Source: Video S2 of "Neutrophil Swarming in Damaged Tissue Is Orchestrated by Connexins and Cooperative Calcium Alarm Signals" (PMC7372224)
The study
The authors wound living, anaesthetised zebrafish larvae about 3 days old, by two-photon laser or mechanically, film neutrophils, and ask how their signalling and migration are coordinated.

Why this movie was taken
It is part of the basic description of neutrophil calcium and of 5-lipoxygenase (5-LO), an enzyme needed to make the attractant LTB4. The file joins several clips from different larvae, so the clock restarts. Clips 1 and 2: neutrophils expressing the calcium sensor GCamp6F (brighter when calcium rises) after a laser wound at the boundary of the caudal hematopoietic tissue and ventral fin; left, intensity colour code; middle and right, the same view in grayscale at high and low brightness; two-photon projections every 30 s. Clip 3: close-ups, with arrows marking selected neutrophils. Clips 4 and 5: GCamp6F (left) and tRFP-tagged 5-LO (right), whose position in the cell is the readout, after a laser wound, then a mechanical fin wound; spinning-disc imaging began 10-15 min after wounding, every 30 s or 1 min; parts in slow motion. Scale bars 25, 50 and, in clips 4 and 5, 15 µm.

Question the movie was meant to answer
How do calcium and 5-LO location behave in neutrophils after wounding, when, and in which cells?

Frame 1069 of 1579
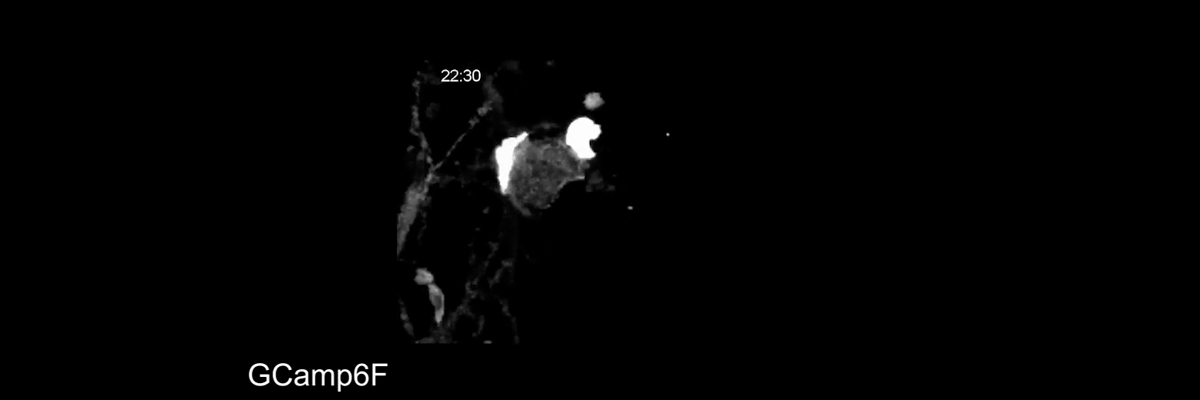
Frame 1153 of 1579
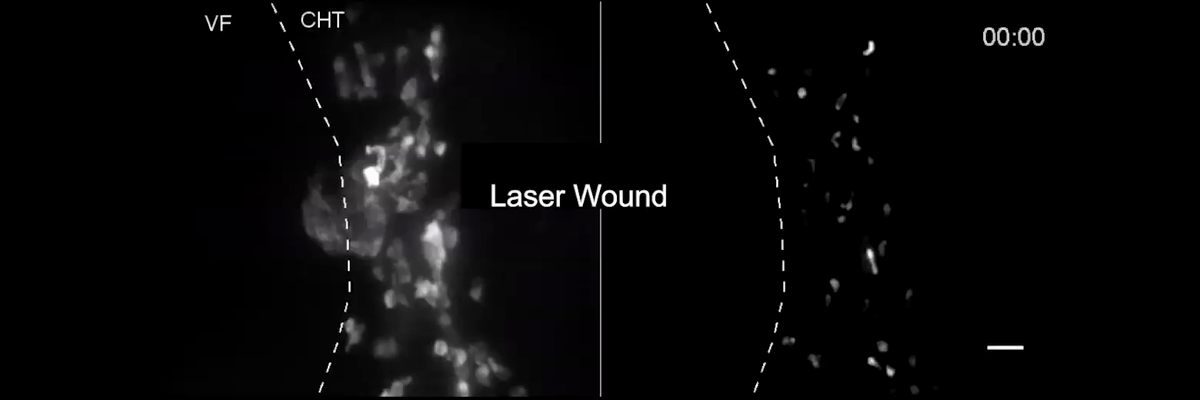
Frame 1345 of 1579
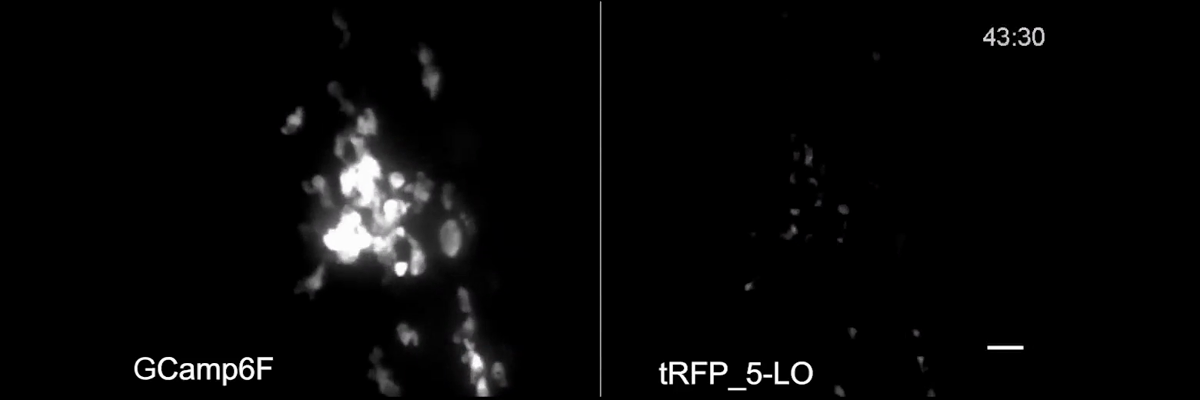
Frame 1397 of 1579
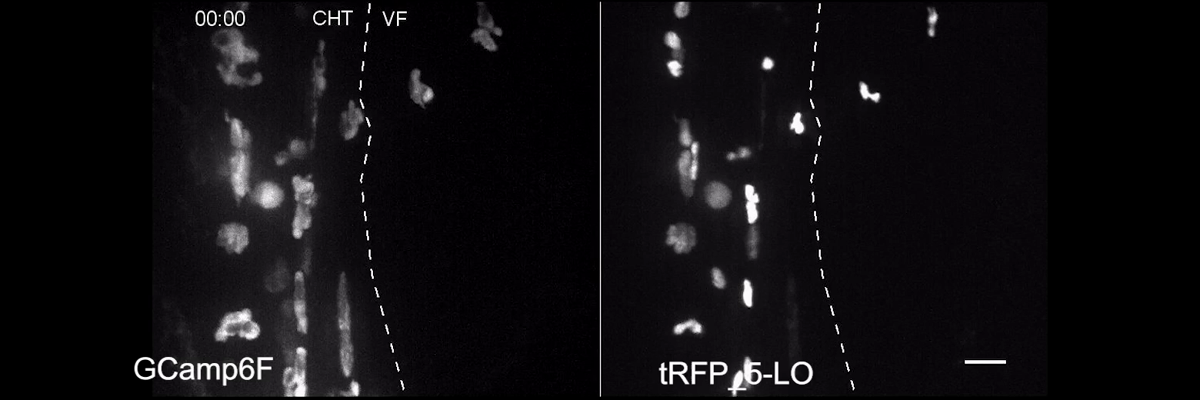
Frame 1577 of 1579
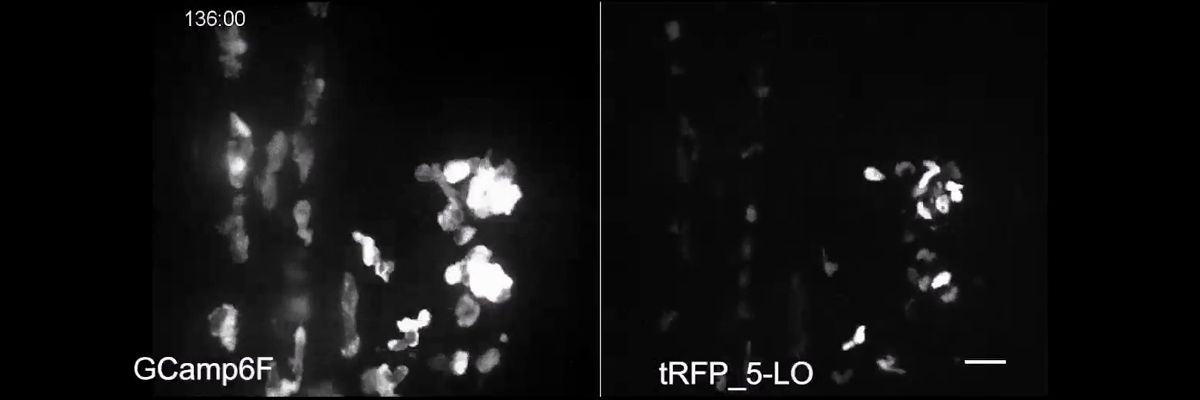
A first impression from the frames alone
A 5-LO-positive body becomes two hollow spheres as surrounding GCamp6F falls, between two phases of cluster growth. At 104:00 the inset shows a large rimmed sphere and a smaller round body, while the boxed GCamp6F area is mostly dim with faint wisps and a small bright dot. The notes record a solid lobed body at 102:00, two bridged hollow bodies at 103:00 and diffuse GCamp6F beyond the cluster at 103:00 that then faded. Separate nuclear lobes may be swelling as the cell breaks open and sheds its cytosol. Both fin groups are larger by 136:00. Inference: a bursting neutrophil may combine 5-LO relocation with release of damage signals and amplify the swarm. Recruits began joining at 94:00, so it did not start this phase, and glare may explain the diffuse signal.

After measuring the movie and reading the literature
A showcased "signalling" neutrophil may have burst
In one event in one zebrafish larva, the neutrophil the paper displays as switching on the alarm enzyme 5-LO also swells its nucleus into two balloons within a minute while a short-lived cloud of calcium-sensor signal appears around the cluster, which looks more like a cell breaking open than ordinary signalling, although no death dye was present to prove it.

The test that would settle this, a death dye or membrane marker, was not part of this clip. What follows is one event in one cell.

The first reader described the nucleus correctly. At 102 min it is a solid, 5-LO-filled bean with a tail. One minute later both parts are round and rimmed, joined by a bridge; at 104 min they are separate. The main lobe gains about 60% in area, the tail lobe 87%, and summed 5-LO falls by a quarter. Over the same minute 0 of 5 usable control nuclei enlarged more than 3% or lost more than 5% of their signal. The bridge, and a single calcium-bright crescent around both parts in Figure 2D, argue for one cell.

The calcium channel surges across the cluster by 102 min. At 103 min extra signal appears outside the cells and is mostly gone a minute later, while control cells stay constant. By eye it is streaked with fragments, but my texture measure did not distinguish it from glare. GCamp6F over the nucleus does not vanish at once: the footprint is 57% saturated at 103 min and 30% at 104, with neighbours overlapping.

I favour rupture of this neutrophil with nuclear swelling, at about 60%. Seen: enlargement, rimming, loss of 5-LO, a transient cloud. Untested: membrane breakage, the origin of the cloud, the order of events and the mechanism. Against it: the paper plots this cell with high GCamp6F in Figure 2F, the swollen lobe is only just larger than the largest isolated fin nucleus, and one-minute sampling is coarse.

The paper uses this cell as its first mechanical-wound example of 5-LO translocation and, in what I read, does not mention swelling or lysis. The other three mechanical examples keep bright GCamp6F, and the laser example rims without enlarging. So 1 of 4 displayed mechanical examples is ambiguous; nothing here speaks against the rest or the general claim. I saw no clear repeat in four other movies, which are too coarse to exclude one.

Swarm amplification is not supported: the upper cluster's main growth came between 97 and 102 min, before the event, and the lower group enlarged modestly.

Violent release by swarming zebrafish neutrophils is published (PMC8298094), as is recruitment of cPLA2 to nuclei under swelling and lysis (PMC12807876). What remains is 5-LO on the enlarged nucleus of an apparently bursting swarm neutrophil: a new case of a known kind, n = 1.

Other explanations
1. Ordinary calcium-driven translocation in a living cell, possibly with reversible swelling (the paper's reading), about 25%. For: calcium surge before rimming; cell 1 plotted as high GCamp6F; partial shrinkage by 104 min; 3 of 4 mechanical examples stay bright. Against: one-minute enlargement, loss of 5-LO, dim box, cloud.
2. NETosis or chromatin swelling (PMC6138659) as the form of rupture, about 20% (within the 60%). For: round swollen nucleus. Against: tens of minutes and merging lobes there; 1 min or less and separating lobes here. No DNA marker.
3. Cloud from a different cell in the cluster, about 20%. Cannot be excluded; swelling would then be coincident.
4. Cloud is glare, about 10%. Against: it rises as saturated area falls, and looks streaked with fragments. For: the texture measure did not distinguish it. Smooth halos do occur (frame 1420; NF279 control).
5. Focus or z shift, about 5%. Against: 0 of 5 control nuclei enlarged. A local flattening of one nucleus remains possible.
6. Two different cells, about 5%. Against: strand, then bridge, and one crescent around both parts.
7. Burst amplified the swarm: not supported; the upper cluster's main growth came before it.
Percentages overlap because several can hold together.

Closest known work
Nearest opened: PMC8298094 (Isles 2021, eLife; passages). Same: neutrophils in zebrafish swarms violently release cytoplasm and chromatin, leaving balloons and debris that lose fluorescence. Differs: cytoplasmic balloons; no 5-LO localisation in the passages read. What is left as new: 5-LO rimming on an enlarged nucleus at the minute of an apparent burst, in one cell.
PMC12807876 (2025, Nat Cell Biol; passages). Same: nuclear swelling or lysis brings cPLA2 to the inner nuclear membrane, also at zebrafish wounds, and post-lytic corpses may keep it there. Differs: cPLA2 and a tension probe, not 5-LO in swarming neutrophils. This makes the mechanism expected.
PMC6138659 (Neubert 2018; passages): slower chromatin swelling in human NETosis.
PMC7372224 (source; opened): same event, read as translocation.
PMC4875569 (Enyedi 2016): could not be opened; not used as evidence.

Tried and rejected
Texture test of cloud against glare: did not separate them, so "streaked" rests on the eye. Automatic haze detector: not specific, frames 1420 and 1546 outrank the event; nothing usable for CBX. Transient-pixel count: 7649 for the event against 1322-5153, but frame spacing differs (1 against 3 min). Display rescaling: rejected. Post-burst recruitment: no rise in upper cluster. Laser control: area varied 2973 to 2399-2799, falling not rising, though segmentation is threshold-dependent. Volume x2-2.5 assumes spheres. Ionophore clip: nuclei too small to measure. Other 3 mechanical examples in Figure 2D: bright GCamp6F, no sign of loss.

